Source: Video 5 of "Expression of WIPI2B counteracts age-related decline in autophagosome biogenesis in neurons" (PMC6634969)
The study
The authors culture dorsal root ganglion (DRG) neurons from mice of different ages and film the distal ends of their neurites live, to ask how the formation of autophagosomes (double-membrane vesicles that enclose material for degradation) compares with age.

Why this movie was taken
It follows individual puncta in the distal neurite of one DRG neuron from a young adult mouse (about 3 months), two days in culture. The neuron expresses GFP-LC3B (transgenic; labels autophagosomes), mCherry-ATG13 (part of the initiation complex) and SNAP-ATG9 (a multi-pass transmembrane protein of the autophagy machinery). Four stacked panels, top to bottom: LC3B, Atg13 and Atg9 in greyscale, then the merge (LC3B green, Atg13 red, Atg9 blue). Arrowheads and an arrow in the merge mark followed puncta; their colour indicates which markers overlap. Spinning-disk confocal, one frame every 3 s; printed clock (min:s) runs 00:00 to 04:09. Retrograde (towards the cell body) is to the right. Scale bar 2 µm.

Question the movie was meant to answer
Which of the three markers are present at individual puncta in this axon tip, and does this change over time?

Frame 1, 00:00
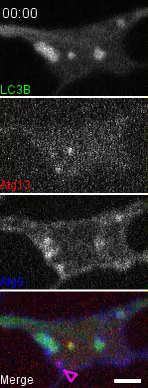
The axon tip of this DRG neuron is a site where autophagosomes form far from the cell body, and here several puncta sit in a widened region from which thinner processes extend. From other work, ATG13 helps the ULK1 kinase complex assemble where a new autophagosome starts. Vesicles carrying ATG9, a lipid scramblase, help seed and supply the membrane. LC3B is then attached to lipid on the growing phagophore and stays with the closed autophagosome, while the initiation factors usually leave; mature autophagosomes move retrogradely by dynein. Following all three markers should show whether puncta pass through these stages in order.

The puncta already differ in composition. At the marked site, at the base of a thin process, ATG13 and ATG9 coincide without a distinct LC3B punctum, consistent with an initiation site that has not yet recruited LC3B. In the middle, a small LC3B punctum overlaps ATG13 with no clear ATG9 enrichment, so it is probably a forming phagophore. The larger LC3B structures on either side lack obvious ATG13 and are likely later autophagosomes or clusters of them. ATG9 overlaps them partly, but it also lines the neurite edge, so overlap alone cannot prove it resides on their membrane. Diffuse LC3B probably represents the unlipidated cytosolic pool.

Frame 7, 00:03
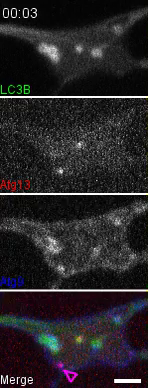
The central punctum now gives stronger evidence of being a single forming autophagosome: LC3B and ATG13 shift together by roughly 0.8 µm in 3 s and still overlap, which a chance crossing of two separate structures would not readily produce. It gains no distinct ATG9 signal. Neighbouring LC3B structures move less, and the one on its retrograde side moves slightly the other way, so this is not simply drift of the whole tip. One step toward the cell body does not establish dynein-driven transport; jostling in the cytoplasm is also possible.

At the marked site, ATG13 and ATG9 persist together near the base of the thin process, still without an LC3B punctum. ATG13 stands out more clearly, perhaps because more initiation complex has assembled, but in such a noisy signal a focus change could do the same. ATG9 still overlaps the larger LC3B structures only unevenly, so its residence on their membranes remains unproven.

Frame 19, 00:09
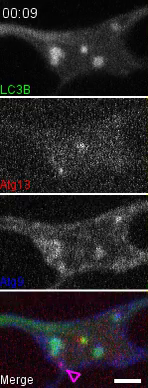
The putative forming phagophore keeps its LC3B and ATG13 but gains no distinct ATG9. It advances only about 0.4 µm toward the cell body in 6 s, too little and too irregular to show sustained dynein transport. ATG13 ends up mostly on its distal side, so the initiation complex may occupy one part of the membrane; noise, or movement between channel exposures, could also separate the signals.

The LC3B structure on its retrograde side shifts sideways by about 0.7 µm, then pauses. ATG9 enrichment still overlaps it, though less displaced, modestly favouring real association over chance overlap. The large distal structure changes from elongated and lobed to more compact, suggesting that several autophagosomes are rearranging or rotating together; fusion cannot be concluded.

The marked site keeps ATG13 and ATG9 without an LC3B punctum, so it has not visibly progressed. ATG13 fluctuates there without a steady rise, which weakens the earlier suggestion of further complex assembly.

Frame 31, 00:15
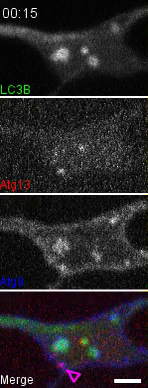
Organelles in the axon tip are being shuffled rather than exported. The putative forming phagophore steps back distally and returns to almost where it began, with its ATG13 following. Following through a reversal makes a chance LC3B-ATG13 overlap less likely. ATG13 again lies slightly to its distal side, weakening noise as the explanation, although offset between the channels could still produce this. Its neighbour on the retrograde side drifts distally, so their spacing shrinks from about 1.4 to 1.1 µm. This is close approach, not evidence of fusion.

The large distal LC3B cluster spreads into several lobes and gathers again within 6 s, so its earlier compaction was reversible, favouring several mobile autophagosomes over one fused body. ATG9 moves with this cluster away from the neurite edge, and also shifts with the drifting neighbour, strengthening the case for association, perhaps on or beside their membranes.

The marked ATG13-ATG9 site stays put, still without an LC3B punctum.

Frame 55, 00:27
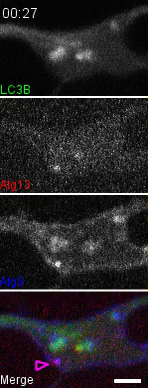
The marked initiation site now behaves as one physical unit: ATG13 and ATG9 slide together about 0.4-0.5 µm along the neurite edge, away from the base of the thin process. This favours a shared structure over chance overlap with edge ATG9, and corrects my impression of a fixed site. ATG9 also condenses into a tighter, brighter spot over these 12 s, probably because ATG9 vesicles are gathering, though sharper focus could contribute. No LC3B punctum has appeared, so visible phagophore growth has not begun.

The putative phagophore and its retrograde neighbour draw together until their LC3B signals touch, with centres about 0.7 µm apart. They keep separate identities: ATG13 stays with the distal lobe and ATG9 mainly with the retrograde one, suggesting close apposition rather than fusion.

Near the retrograde branch, ATG9 and LC3B shift relative to each other, so they may be neighbouring structures there.

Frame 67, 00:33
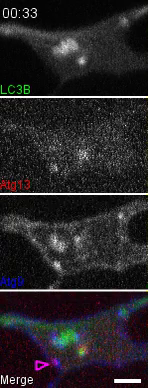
The touching pair has come apart, so it was two organelles in contact, not a fusion. The ATG13-bearing phagophore stays behind as a single compact LC3B punctum. Its retrograde neighbour probably swings over to the large distal cluster, which extends toward the cell body as patchy ATG9 appears beside its new lobe; 3 s sampling leaves that identity uncertain. Separation also shows that ATG13 belongs to the small punctum, where it is now stronger and broader, while ATG9 is still not distinctly enriched. ATG13 no longer lies distally, so rotation or channel offset competes with a fixed membrane polarity.

At the marked site, ATG13 and ATG9 persist without an LC3B punctum. ATG9 spreads along the neurite edge again, so its earlier tightening does not show lasting vesicle accumulation.

By the retrograde branch, LC3B advances about 0.7 µm toward the cell body; ATG9 separates from it, then overlaps again, supporting neighbouring structures rather than one organelle.

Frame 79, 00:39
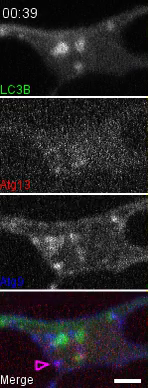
The large LC3B cluster separates into two bodies: one lobe jumps about 0.9 µm toward the cell body within 3 s, then slips back slightly. This supports neighbouring autophagosomes in temporary contact, and probably the earlier neighbour leaving again, though its identity was lost in the cluster. ATG9 first moves with this lobe but ends about 0.7 µm to its distal side, so it may sit on an attached or nearby vesicle rather than throughout the LC3B-positive membrane.

The small phagophore keeps LC3B with weaker ATG13. Because both dim together, movement out of focus could explain this; ATG13 loss on maturation cannot be inferred. A faint ATG9 patch appears beside it, without clear enrichment on the punctum.

ATG13 and ATG9 persist at the marked site, still without an LC3B punctum. By the retrograde branch, LC3B reverses distally by about 1 µm and ATG9 follows only partway, so its earlier advance was not sustained retrograde transport.

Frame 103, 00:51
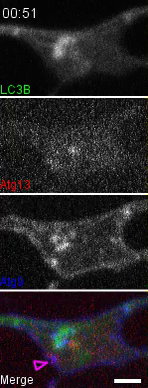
The LC3B bodies gather again: the two that had separated approach over 6 s, touch at 00:48 and form one elongated, lobed cluster. As earlier contacts proved reversible, this is probably apposition, not fusion. ATG9 remains patchy among the lobes.

The small phagophore loses its compact LC3B and becomes a diffuse patch, more likely through movement out of focus than disassembly. An ATG13 spot appears beside the cluster, about where a compact ATG9 spot lay 3 s earlier. It could be a new initiation site or ATG13 from the phagophore, but one noisy frame cannot decide.

At the marked site, ATG9 slides about 0.5 µm from the process base within 3 s, then largely holds; ATG13 fluctuates with it, still without an LC3B punctum.

By the retrograde branch, LC3B and ATG9 jump about 1 µm toward the cell body together in the last 3 s, strengthening physical association over mere proximity; a motor could drive this, but one step cannot show it.

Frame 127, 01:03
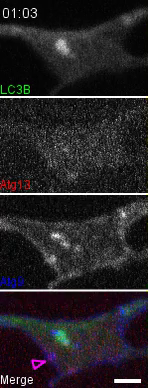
An autophagosome probably leaves the tip here. A small LC3B punctum lies in mid-tip at 00:54 and a broader one slightly retrograde at 00:57. A bright LC3B body then appears in the lower retrograde branch at 01:00 and is gone by 01:03. If these are one organelle, it moved about 2.5 µm in 3 s, a speed compatible with dynein. Its greater brightness and the 3 s gaps leave that identity uncertain. The branch body carries no distinct ATG13 or ATG9 punctum, as expected after initiation factors leave.

The remaining LC3B cluster becomes smaller and reorients. Its ATG9 patches realign with it, strengthening association, while one ATG9 spot sits apart on its retrograde side.

The ATG13 spot beside the cluster vanishes by 00:54, giving no support for a new site there. A weak ATG13 patch instead appears near the neurite edge by 01:00 and persists, possibly another initiation site. The marked site retains ATG9 with fluctuating ATG13, still without LC3B. In the upper branch, LC3B and ATG9 stay together without sustained retrograde movement.

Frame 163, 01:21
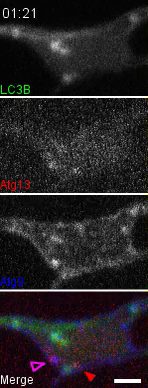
A second initiation site is probably being established. The weak ATG13 patch near the lower edge, lost in noise at 01:06, stands out from 01:09 and stays in nearly the same place, as expected for an assembled complex. It has no distinct ATG9 punctum, though ATG9 along the membrane could mask a small amount. LC3B shows no clear focus on it through 01:15, but at 01:18 and 01:21 a very faint LC3B speck lies within about 0.2 µm of ATG13, possibly the first LC3B recruitment. The first marked site keeps ATG13 while ATG9 becomes compact and bright again, still without LC3B; such tightening reversed before.

A separate, much brighter LC3B punctum appears at the base of the thin process at 01:15 and brightens by 01:18. It lies about 0.8-1.1 µm from the new ATG13 spot, so it is a different structure, although its glare could add to the faint speck. Appearing this fast, it more likely came from the process or another focal plane than formed there.

A bright ATG9 spot beside the upper edge at 01:18 is weaker 3 s later, when one ATG9 spot lies close by and a diffuse patch lies further retrograde. Transport of an ATG9 vesicle is possible, but no run is shown.

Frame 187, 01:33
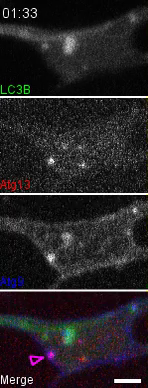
The first marked site now looks like an initiation complex building up. ATG9 was already compact there at 01:21, and from 01:24 ATG13 stands out sharply beside it and stays bright in every frame. This is steadier than earlier fluctuations and suggests more ATG13 recruitment, perhaps helped by clustered ATG9 vesicles, though better focus could contribute. LC3B has still not formed a punctum there.

At the second site, ATG13 shifts about 0.6 µm away from the edge between 01:24 and 01:33, remaining detectable in each frame and still without distinct ATG9. Very faint LC3B stays within about 0.2 µm of it throughout and moves with it, which favours LC3B recruitment onto this site over a chance overlap; the signal is still close to the diffuse background.

The LC3B punctum at the process base fades by 01:27 without joining this site, supporting a passing organelle; the faint LC3B on ATG13 remains after it fades, so it is not simply glare from that organelle. The main cluster moves about 0.7 µm toward the cell body, mostly in the last 3 s, and becomes compact with its ATG9, while a small LC3B body remains distally, so the grouping is again loose.

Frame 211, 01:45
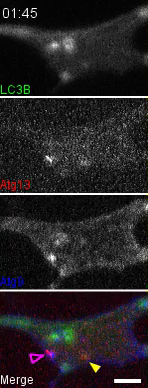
The second site now looks like an early phagophore. Faint LC3B persists on or within about 0.3 µm of the ATG13 spot in every frame, at a fairly constant level, and both remain in place, favouring recruitment onto an initiation complex over a passing organelle. Distinct ATG9 is still absent, although too few vesicles to resolve could suffice. By 01:45 ATG13 is weaker and broader, but one noisy frame cannot show that the complex is leaving.

The first site keeps strong ATG13 and compact ATG9 without LC3B, so sustained initiation-factor enrichment has not yet led to detectable LC3B recruitment. ATG13's brief streak beside ATG9 probably reflects movement.

The main cluster again resolves into two LC3B bodies, about 1.1 µm apart. ATG9 shifts from the retrograde body to between them, suggesting a mobile neighbouring vesicle. An LC3B punctum reappears abruptly at the process base with ATG9, probably another arriving organelle. In the upper branch, LC3B advances gradually about 1 µm toward the cell body while ATG9 follows irregularly.

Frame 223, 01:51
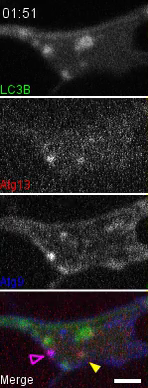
The two main LC3B bodies meet again and then part, and the larger one may be pulled by a motor. They form one mass by 01:48, but at 01:51 a small body remains distally while a larger one lies about 2.5 µm closer to the cell body. That single step is compatible with dynein, but earlier reversals mean it is not yet sustained export. The compact ATG9 spot stays behind between them, so I correct my stronger claims of association: this ATG9 is probably a separate neighbouring vesicle.

At the second site, ATG13 sharpens again and shifts slightly distally with its faint LC3B, so its broadening at 01:45 was not complex departure. The shared movement supports an early phagophore, still without distinct ATG9. The first site's ATG13 loses its streak and overlaps compact ATG9; the nearby LC3B body remains about 1 µm away, so LC3B recruitment is still absent.

LC3B in the upper branch is nearly gone by 01:51, probably having continued retrogradely out of view.

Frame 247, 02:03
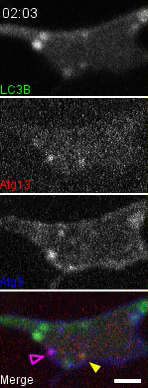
An autophagosome probably leaves the tip by motor transport. The large LC3B body vanishes from mid-tip by 01:54 as a similarly bright one appears in the upper retrograde branch, about 4 µm away. If they are one organelle, it moved at about 1.3 µm/s, fast but plausible for dynein. It advances more slowly to the edge of view, then lingers there. The compact ATG9 spot stays in mid-tip, confirming that it was a separate neighbour.

The small distal LC3B body slides about 0.7 µm away from the first site, while another LC3B punctum comes in from the distal neurite and ends beside it. Weak ATG13 follows the first of these bodies, so it may be a phagophore retaining initiation complex, and I was wrong to treat it as a mature organelle. It has no distinct ATG9.

At the second site, ATG13 and faint LC3B persist together without distinct ATG9, strengthening the early-phagophore reading. The first site keeps ATG13 and ATG9 but gains no LC3B, and both look dimmer at 02:03.

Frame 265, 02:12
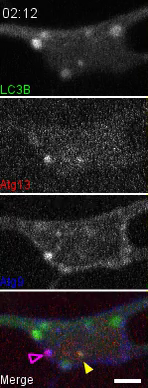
The large LC3B body reverses instead of leaving the tip. From the upper retrograde branch it returns distally by about 2.4 µm over 9 s, with steps near 1 µm that shorten at the end. I therefore withdraw my 02:03 reading of export. Several similar steps suggest transport along microtubules, perhaps by kinesin in a tug-of-war with dynein, although passive drag remains possible. ATG9 near it shifts toward the edge between the branches rather than following closely, so they are probably neighbours.

The second site continues to mature: its LC3B becomes a sharper, brighter punctum at 02:09-02:12 while fluctuating ATG13 stays on it and both shift slightly distally. This is probably more lipidated LC3B on a growing phagophore, although focus could contribute. ATG9 is still not distinctly enriched.

The first site's ATG13 and ATG9 recover from their dimming at 02:03, so its initiation factors had not been lost, yet LC3B remains absent. The distal LC3B pair stays touching, with weak ATG13 beside it.

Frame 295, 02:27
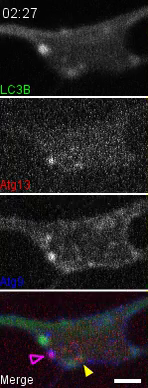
The LC3B organelles gather at the distal end of the tip and then disperse again. By 02:15 the large reversing body and the smaller mid-tip punctum have both vanished, while another LC3B body joins the distal pair. Either could have run there, 4.4 or 2.5 µm in 3 s, both motor-compatible, but their identity is lost. The group rearranges without clear fusion, and by 02:27 mainly one bright body remains. A weak LC3B body with ATG9 then appears in the lower retrograde branch, its origin unresolved.

The remaining body approaches the first site to about 1.2 µm without joining it, so ATG13 and ATG9 still persist there without LC3B. A compact ATG9 spot stays on its retrograde side from 02:15, suggesting a tethered or neighbouring vesicle. Its weak ATG13 is no longer discernible at 02:27; complex departure or noise could explain this.

At the second site, ATG13 and LC3B shift together toward the LC3B body at the process base, supporting one phagophore. Both dim at 02:27, so further maturation is not shown.

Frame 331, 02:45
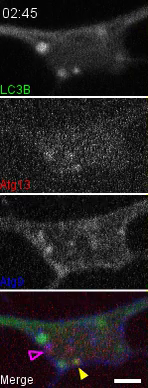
The second site now holds a distinct forming phagophore. Its LC3B recovers from 02:30 as a small compact punctum and stays nearly stationary with ATG13 through 02:45, so the dimming at 02:27 was not loss. The larger LC3B body at the process base comes within about 0.6 µm, then separates to about 1.1 µm. ATG13 stays with the small punctum, showing that they are distinct structures. ATG9 still shows no clear enrichment there, although it gathers at the base of the thin process.

At the first site, ATG13 and ATG9 stay bright through 02:42 and shift together about 0.4 µm toward the bright LC3B body, reaching within about 0.8-0.9 µm, still without their own LC3B. Both dim at 02:45. Factor departure is possible, but the similar dimming at 02:03 reversed, so focus remains a good explanation.

An LC3B body appears in the upper retrograde branch at 02:30, lingers, then probably returns distally by about 2 µm from 02:39, again short of sustained export.

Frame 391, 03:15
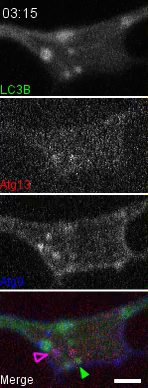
The phagophore at the second site gradually loses its initiation complex. ATG13 is still clear on its LC3B punctum through 02:51, then weakens step by step, with recurrent weak ATG13 at 02:54-03:03, about half the earlier level by 03:06-03:12 and nothing above background at 03:15, while compact LC3B keeps the same brightness. ATG13 is bright at the first site over most of these frames, so bleaching or channel-wide dimming is unlikely to explain this. The order, ATG13 first, LC3B added, ATG13 fading, fits known maturation, but does not show that the membrane has closed. A separate ATG13 patch recurs in mid-tip, perhaps another initiation site; a small LC3B punctum that appears near it at 03:12 stays some 0.6-1 µm away.

The first site's ATG13 and ATG9 recover strongly from 02:54 to 03:09, so the dimming at 02:45 was not departure; both weaken again by 03:15. The bright LC3B body elongates almost into contact at 03:09, then rounds up about 0.9 µm away, so its LC3B is not the site's own. A compact ATG9 spot follows its distal side, probably a tethered vesicle.

An LC3B body enters the upper retrograde branch by 03:00 but stalls there, without sustained export.

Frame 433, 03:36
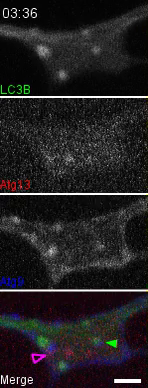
The phagophore at the second site has probably passed its initiation stage and become mobile. It stays near its site through 03:27 with no ATG13 above background, then its compact LC3B moves about 2 µm by 03:36, obliquely toward the cell body. The ATG13 patch left in mid-tip was already there while this punctum still carried its own ATG13, so it is a separate site rather than complex shed on departure; closure is still unproven. ATG9 appears beside the phagophore only at 03:36, probably a neighbouring vesicle.

LC3B organelles also make the most directed retrograde runs so far. A large LC3B mass leaves the upper edge slowly and accelerates to about 0.6 µm/s; most of it has passed out through the upper branch by 03:33, and a smaller trailing LC3B body is gone by 03:36. The small mid-tip LC3B punctum, without clear ATG13 or ATG9, probably runs into the lower retrograde branch, about 3.1 µm to 03:24 and 1.8 µm more to the edge of view at 03:27. Its steady brightness supports one organelle, though 3 s gaps leave some doubt. Successive steps in one direction favour dynein-driven export.

The first site's ATG13 brightens at 03:18, then weakens by 03:33 while ATG9 persists, still without its own LC3B. The nearby LC3B body retreats distally. The ATG9 spot on its distal side apparently runs further distally without it, so I withdraw the tethering suggestion.

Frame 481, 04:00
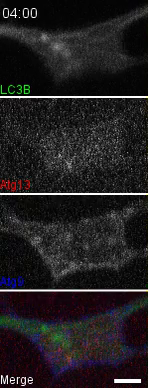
The phagophore that formed at the second site probably finishes its work at the tip and is taken into dynein-driven transport. Its LC3B wanders only about 0.6 µm until 03:48, then runs into the upper retrograde branch in two steps of about 2 µm per 3 s (about 0.7 µm/s) and is out of view by 04:00. ATG13 is not discernible on it during the run, as expected of a mature autophagosome, though closure is not shown.

ATG9 overlaps this LC3B at 03:39 and elongates with it at 03:42, so my 03:36 reading of a mere neighbour was too dismissive; ATG9 is no longer distinct there by 03:48, before the run. Transient docking of an ATG9 vesicle fits best.

At the first site, compact ATG9 disperses from 03:42, still without its own LC3B, so initiation may have stalled. A separate ATG13 patch lingers mid-tip, near where the departed phagophore formed, weakening by 04:00. The bright LC3B body shifts about 1.2 µm toward the cell body and dims.

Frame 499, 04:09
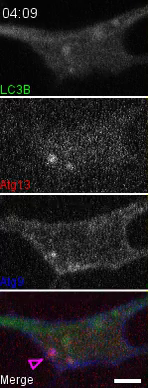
The tip is starting initiation again. At the first site, ATG13 and ATG9 gather from diffuse patches at 04:03 into compact, overlapping spots by 04:09, so my suggestion that initiation had stalled was premature. Either the complex persisted or a new one formed there. It still has no LC3B punctum, so over the whole movie these two factors coincide repeatedly without visible phagophore growth.

About 1.4 µm away, the mid-tip ATG13 patch sharpens at 04:03-04:06, and a faint LC3B punctum lies on it in three successive frames. This is probably another early phagophore, near where the departed one formed, which hints at a favoured initiation region. ATG13 weakens at 04:09, but one frame cannot show departure; edge ATG9 could mask a small amount there.

The bright LC3B body probably advances about 3 µm toward the cell body in successive steps, consistent with dynein. Faint ATG9 near it suggests, without proving, association. Another LC3B body appears at the upper branch by 04:06, its origin unresolved.

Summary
The axon tip builds autophagosomes by assembling initiation factors, adding lipidated LC3B to a growing phagophore, then sending the organelle toward the cell body. From 00:00 to 04:09, ATG13 and ATG9 repeatedly coincide at a mobile site along the distal neurite edge. They fluctuate and re-concentrate but never visibly gain their own LC3B.

A second site appears to progress. ATG13 stands out from 01:09, very faint LC3B joins from about 01:18 and moves with it, LC3B becomes compact by 02:09-02:12, and ATG13 fades gradually from 02:54 to background by 03:15. The LC3B punctum becomes mobile by 03:36 and probably leaves through the upper retrograde branch by 04:00. Nearby in mid-tip, a third ATG13 patch recurs from about 02:42 and shows faint LC3B only at 04:03-04:09.

Larger LC3B bodies mostly shuffle, touch and separate, as at 00:27-00:33. Between 03:15 and 03:36 a large LC3B mass leaves by the upper branch and a small LC3B punctum probably by the lower one, at about 0.6-1 µm/s, suggesting dynein transport. Closure, fusion and motor identity are not shown, and 3 s gaps leave some identities uncertain.

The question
Partly answered. Puncta differ in composition: the marked edge site has ATG13 and ATG9 without LC3B (00:00, 00:33, 01:33, 02:27, 04:09); the small mid-tip punctum has LC3B and ATG13 without clear ATG9 (00:00, 00:33); larger LC3B bodies usually lack clear ATG13, with variable ATG9 overlap.

Composition changes at the second site: ATG13 first (01:09-01:15), then ATG13 with LC3B (faint from 01:18, clear to 02:51), then LC3B with declining ATG13 (02:54-03:12) and finally LC3B alone (from 03:15). ATG9 overlaps it only briefly (03:39-03:45); before that, averaged ATG9 there is at most about a tenth of that at the marked site. No punctum clearly carries all three markers through a complete sequence. Noisy ATG13, edge ATG9 and focus changes make absence uncertain, and one axon tip cannot establish a general rule.

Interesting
1. The ATG13-ATG9 site persists for about 4 min without LC3B, whereas the second site gains faint LC3B within about 10-20 s of its ATG13 appearing. The first may be stalled before LC3 lipidation, or be a reused platform; repeated ATG13 recruitment to one target is known from mitophagy (PMC8143212). Persistence is fairly certain, a stall is not. Imaging WIPI2 or ATG16L1 there, and photobleaching ATG13 to measure exchange, would separate these.

2. The second site and the mid-tip ATG13 patch that later shows LC3B lie close together, hinting at a favoured initiation region. Confidence is low with two events. Mapping many events against an ER marker, compared with randomised positions, would test it; ER contact is my guess.

3. LC3B bodies often reverse and touch without lasting merger, yet a few then run retrogradely. Opposing motors may hold them until maturation favours dynein. The reversals are well supported; the mechanism is speculative. Faster volumetric imaging with microtubule and late endosome markers, plus acute dynein or kinesin inhibition, would test it and expose focus losses.

